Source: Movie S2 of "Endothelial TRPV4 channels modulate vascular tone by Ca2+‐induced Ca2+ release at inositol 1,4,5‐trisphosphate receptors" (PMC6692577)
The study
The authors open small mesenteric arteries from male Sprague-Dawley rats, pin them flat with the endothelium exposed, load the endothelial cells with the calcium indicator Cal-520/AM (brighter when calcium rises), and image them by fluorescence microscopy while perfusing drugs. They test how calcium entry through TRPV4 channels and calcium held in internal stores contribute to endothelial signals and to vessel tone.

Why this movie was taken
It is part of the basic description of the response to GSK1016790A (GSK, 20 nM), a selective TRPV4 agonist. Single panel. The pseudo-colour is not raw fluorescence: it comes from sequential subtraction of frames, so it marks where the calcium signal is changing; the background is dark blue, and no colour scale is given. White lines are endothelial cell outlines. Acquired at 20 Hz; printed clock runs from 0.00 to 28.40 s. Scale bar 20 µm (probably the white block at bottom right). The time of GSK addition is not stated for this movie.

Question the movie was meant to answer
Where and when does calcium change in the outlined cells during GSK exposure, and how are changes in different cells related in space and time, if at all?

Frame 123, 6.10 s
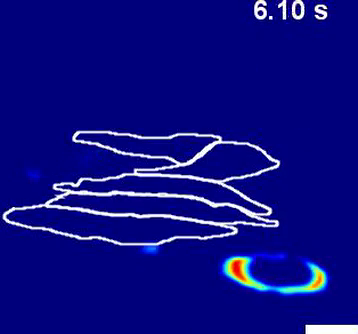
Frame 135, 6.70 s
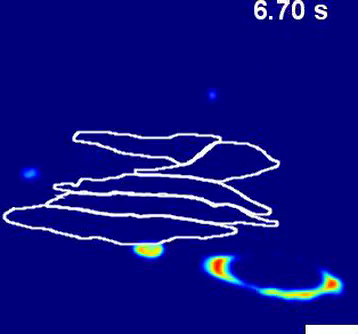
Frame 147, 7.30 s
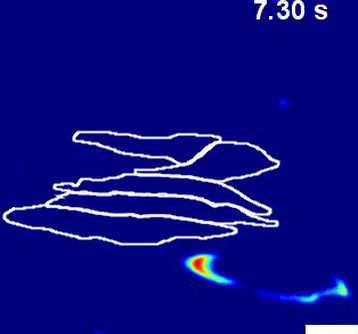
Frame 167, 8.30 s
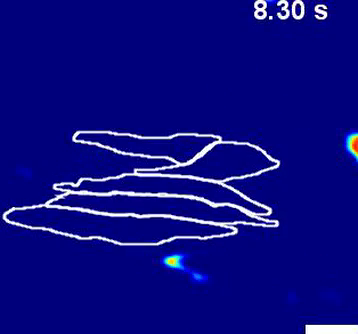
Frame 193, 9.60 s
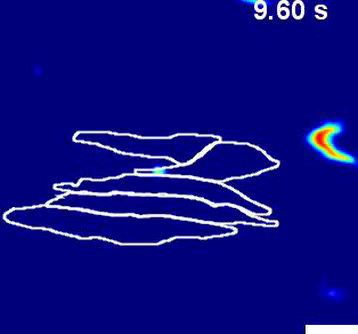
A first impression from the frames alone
The later wave is born where the first wave's trailing end died, with faint calcium rises linking the two. Frames: between 6.1 and 6.7 s the first wave's side margin (the side away from the outlined group) strengthens again and creeps sideways while its middle is quiet. The trailing end dies near 7.65 s. Faint spots persist in that same small area at about 8.1-8.3, 8.9 and 9.6-9.7 s, then grow into the patch that becomes the ring by 10.9 s and a full wave by 11.4 s. The later wave's path lies along or just outside the first wave's side margin. Inference: the first wave may have leaked sideways into an adjacent cell, smouldered below threshold for about 2 s and then ignited it. The notes treat the later patch as scattered sites firing in parallel and do not connect it to the first wave's dead end. A similar delay with a persistent faint signal occurs at the lowest outlined cell (13.4-15.4 s), so slow handoff may be a repeatable mode of cell-to-cell spread. Alternatives: one cell refiring, decaying signal that happens to sit near an independent site, or overlap of cell edges.

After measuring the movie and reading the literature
Second calcium wave starts where first one faded
In one case in one movie of a rat artery lining given a TRPV4 activator, a calcium wave crept sideways and stopped, and about 1.5 s later a second wave began in the strip it had just covered; whether the first caused the second is untested, and a second movie shows no general tendency for this.

What cannot be tested comes first. The movie shows only where calcium is rising, so it cannot say whether calcium stayed raised between the two waves; there is no membrane label and no intervention. The one population test available came out against a common effect.

What is seen is one case. Under a TRPV4 agonist, a wave starts in an unoutlined cell at about 3.9 s. From about 6 s its middle goes quiet while its lower margin creeps sideways at roughly 3-5 µm/s. Margin and right end stop almost together by 7.55 s. A new signal appears at 9.0 s, about 6 µm from the last bright tip and inside recently active pixels, and becomes a ring by about 10.45 s. Checked in every frame, that site has just these two episodes in 29 s.

Parts of the reader's account fail. The link is not continuous: a weak spot at about 8 s is followed by about 0.75 s of near silence. The second wave does not just skirt the first: 47% of its area had been swept, and a strip mostly 1.5-6 µm thick rose fully twice. The margin widens rather than re-brightens.

Outlines in Figure 2a, registered by hand, favour two cells: the second wave's seed falls in the narrow lower neighbour in 37 of 49 trial shifts, in the first cell in 5 and in neither in 7. Who owns the shared strip is unresolved.

Causation is untested. Only 2 of 19 starts here were near recently ended activity, against 0.86-2.56 by chance. In S1, near starts were at chance in all three windows, and the test found planted effects of 10% in the two larger windows but not in the smallest. S3 exceeds shifted times but not a quiet-site null. Figure S4 shows a site in one cell firing twice about 2 s apart under the same drug, so a partly invaded neighbour firing again is a serious rival.

I put delayed ignition of the neighbour at 35%, an independent start at 35%, and a second firing of the partly invaded neighbour at 25%. The paper describes seamless crossing, and I found no mention of this sequence in the parts read. Delayed handoff itself is known: one-cell IP3 release gave a small rise in a neighbour after about 8 s (PMC4836367).

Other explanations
A. Independent start, about 35%. FOR: 10-25% of the field lay within 8-25 px of recently ended activity at 9.0 s; near starts are at about chance here and in S1; (103,63) fires repeatedly without a preceding wave. AGAINST: the seed box fires only in this window. B. Cell R, already partly invaded at 6.2-7.5 s, fires again, about 25%. FOR: 46-66% of R was swept in pass 1; its left part rose 1943 against 2374 in pass 2, its middle 1341 against 2262; Figure S4 shows one GSK-treated cell whose right-end site fires twice about 2 s apart, fading in between. AGAINST: R's right part barely rose in pass 1 (94 vs 2139); pass 1 also exceeds P's outline by about 10 px where R is absent, so this may be blur; HUVEC did not respond twice within 17 s (PMC3531288). C. P fires again, about 3%: P's rise in pass 2 is 122 vs 2127. D. Display or splice artefact, about 2%: no duplicate frames, smooth fronts.

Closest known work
Nearest: PMC4836367 (opened by passages): photolysing caged IP3 in one endothelial cell of an intact rat artery gives a small calcium rise in a neighbour after about 8 s. Same: delayed handoff in native endothelium. Left as new, if causal: a shorter delay under a TRPV4 agonist, with a full wave restarting inside a strip the first wave had covered (n=1). PMC3531288 (opened by passages): HUVEC chains, cell-to-cell time varies about two-fold, no second response within 17 s. PMC6341391 (opened): single sites fire repeatedly with varying spread, rarely reaching neighbours, no agonist. PMC9328419 (opened): IP3-evoked waves across cells, spread proportional to initial release. PMC12243451 (opened): regenerative IP3 production in receiving cells. PMC9170162: search result only.

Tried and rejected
'Faint rises link the two throughout': rejected, max 13 at 8.2-8.95 s. 'Path along or just outside the margin': rejected as the whole story, 47% overlap. 'Margin re-brightens': no, the strip widens while high values stay flat. 'Slow handoff as a repeatable mode': not supported, 2 of 19 starts here against 0.86-2.56 by chance, S1 at chance with a working spike-in control, S3 confounded. Lowest outlined cell as second example: not accepted; interior max 9 at 13.6 s, 19-20 at 14.2-14.8 s, 49 at 15.4 s, 124 at 16.0 s while the neighbour stays active, so a slow continuous crossing. Exact cell of the shared strip: not resolvable.

